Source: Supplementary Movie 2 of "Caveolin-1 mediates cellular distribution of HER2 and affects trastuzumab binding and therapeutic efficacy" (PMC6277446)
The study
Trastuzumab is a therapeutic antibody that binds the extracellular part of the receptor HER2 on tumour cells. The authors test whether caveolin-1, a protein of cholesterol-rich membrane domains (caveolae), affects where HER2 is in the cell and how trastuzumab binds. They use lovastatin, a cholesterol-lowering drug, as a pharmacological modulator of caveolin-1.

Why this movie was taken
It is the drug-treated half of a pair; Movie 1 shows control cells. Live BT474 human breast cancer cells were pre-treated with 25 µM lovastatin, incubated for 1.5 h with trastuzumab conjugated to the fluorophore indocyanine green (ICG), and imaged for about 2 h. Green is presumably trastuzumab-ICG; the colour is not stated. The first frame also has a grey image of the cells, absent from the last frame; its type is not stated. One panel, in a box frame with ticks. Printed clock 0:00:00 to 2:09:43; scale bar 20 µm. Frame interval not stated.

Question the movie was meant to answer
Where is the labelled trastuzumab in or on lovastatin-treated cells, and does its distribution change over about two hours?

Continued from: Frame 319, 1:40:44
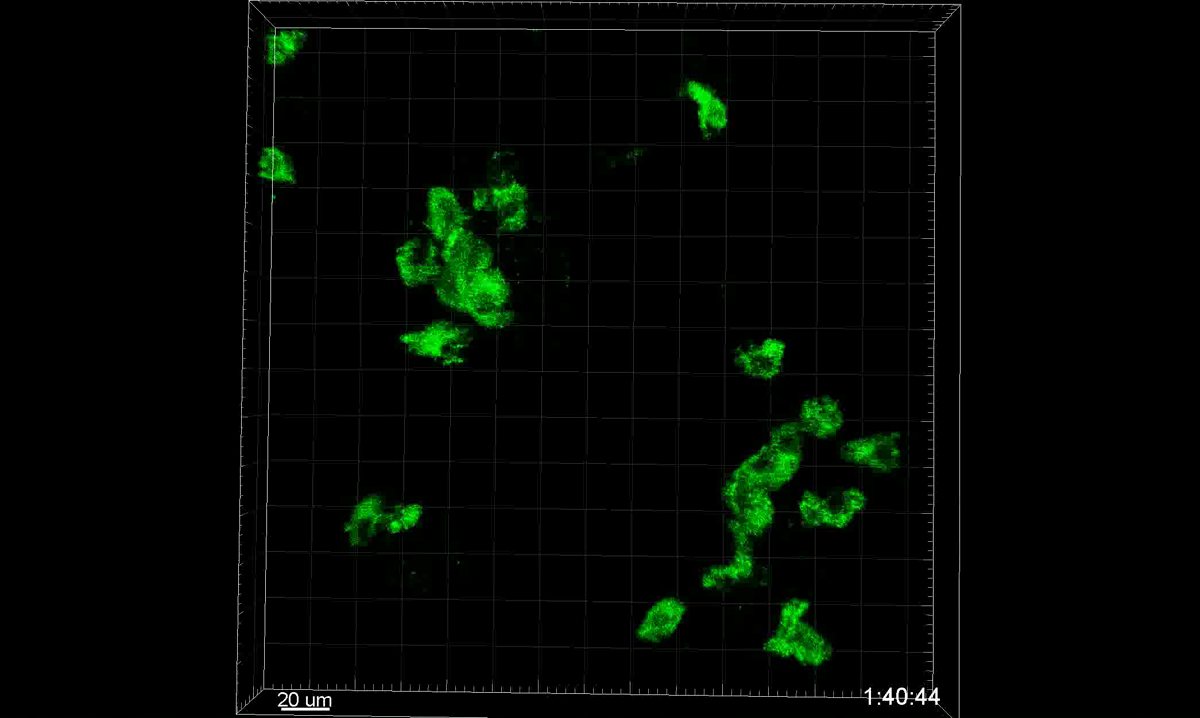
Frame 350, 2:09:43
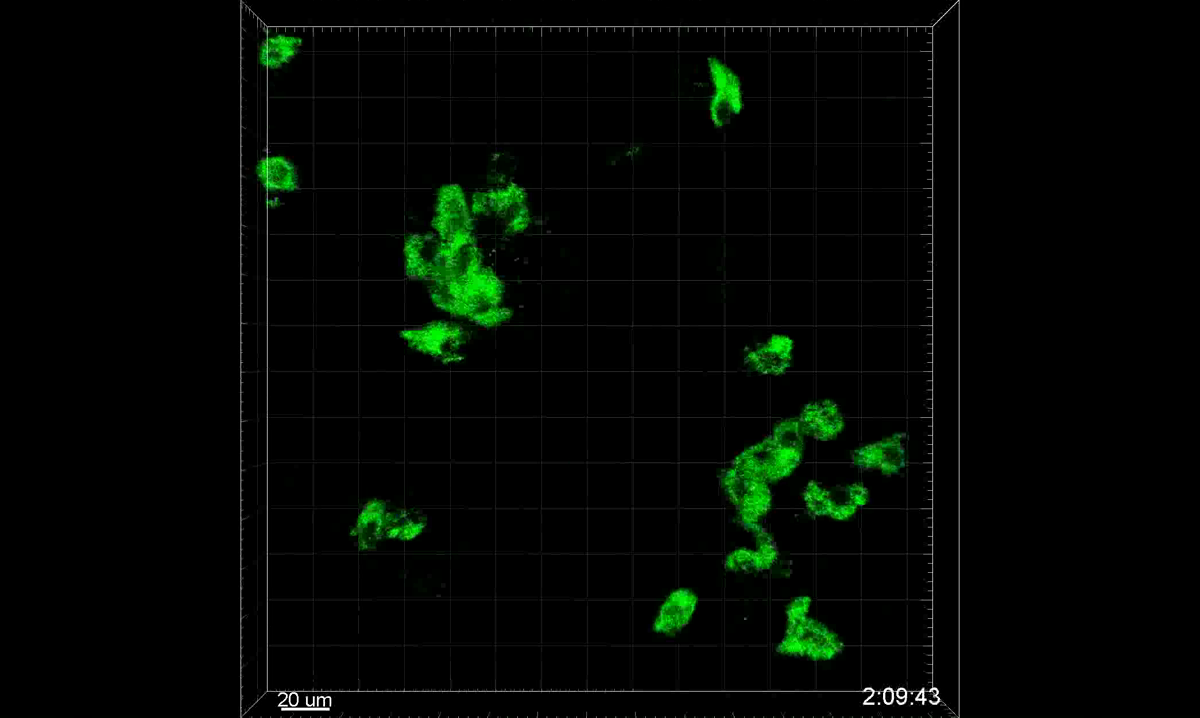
The cells reshape and pack together over these 29 minutes, and their trastuzumab-ICG moves with them. In the left island, the edge cell's gap has narrowed by about 1:54 as it presses against the cluster, which favours closer packing over antibody redistribution for the joining I noted earlier. The cell at the chain's lower end, already L-shaped, shifts its far tip by roughly 10 µm as its neck thins and bends. The crescent near the upper edge straightens, mostly after 2:00, and opens a dark hollow at one end, which could be its nucleus or a cleft between two prongs. Such slow changes are probably actomyosin-driven.

Overall brightness drops by about a fifth in the recording at 1:54 and then recovers, ending about 10% above 1:41. Untreated cells in the companion movie drop by the same fraction at nearly the same clock time, so the dip is a shared imaging effect and not loss of antibody. After two hours, antibody still forms broad, grainy bands around dim centres, without obvious perinuclear collapse or clearance. Slow HER2 turnover or balanced recycling remains plausible. The movie cannot separate surface from vesicular antibody.

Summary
BT474 cells display abundant HER2, which trastuzumab binds from outside; bound receptor can stay at the membrane, recycle or go to lysosomes. Here lovastatin-treated cells had been loaded for 1.5 h, so at 0:00 trastuzumab-ICG already marked a scattered subset of cells within spread islands. The cells were imaged about every 5.4 minutes, so only slow change can be followed. At 0:27:31, without the grey image, antibody formed broad, grainy bands around dim centres, probably nuclei. Rotating views of that same recording show signal through much of the imaged cell height, but depth blur hides whether it is membrane or vesicles. The left-hand islands vanish in a single recording (0:54:56–0:58:40) and return with the same pattern, so this was an imaging fault or passing obstruction. Between 0:45 and 1:41 the signal of all loaded cells rose together, by about half in total. Meanwhile the cells slowly reshaped: an edge protrusion grew, a rounded, unlabelled cell became granular, the left cluster packed closer and the chain's end cell shifted. Antibody moved with its cells, with no obvious clearance or perinuclear collapse.

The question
The movie answers this partly. Trastuzumab-ICG is associated with particular cells, as speckled bands around dim centres (0:27:31, 2:09:43), and spans much of the imaged cell height (0:30:51). Over two hours its cell-to-cell distribution is largely stable, while its brightness rises (0:45 against 1:41 and 2:09:43, both unmasked). A lasting surface pool, slow HER2 turnover or balanced recycling would all fit, as would antibody already in vesicles, because no membrane or endosome marker is present. In the untreated companion movie, antibody also sits in a subset of cells, as grainy profiles that persist for two hours, so these features are not specific to lovastatin. Its signal changes little between about 0:44 and 2:08, so the rise may be specific to the treated cells, but one field each, unknown focus and display settings, and missing initial binding prevent a firm conclusion. In related work on gastric cancer cells, lovastatin increased surface HER2 and membrane-bound antibody [PMC6836866], which would be compatible.

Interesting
1. Loading differs sharply between neighbours, and large parts of the islands stay nearly dark even unmasked; untreated cells show the same. I am fairly sure of the pattern, not its cause: HER2 level, antibody access, cell height or imaging depth. Staining HER2 with a non-competing antibody after fixation and permeabilisation would compare receptor with bound drug.

2. Several contacts between loaded cells lack bright seams (0:32:19). Tight junctions may keep antibody from lateral HER2, or HER2 may lie mainly on the free surface. Confidence is low to moderate, because depth summing could hide seams. Opening junctions by calcium removal before loading, alongside E-cadherin and HER2 staining, would test this.

3. Loaded cells brighten by about half between 0:45 and 1:41, whereas untreated cells change by less than a tenth. Continued binding to HER2 retained at the surface would explain it, but so would focus drift at this one field. The brightening is fairly certain, its cause unknown. Washing out free antibody before imaging, with repeated fields, an internal reference dye and an acid wash to strip surface antibody, would separate these.

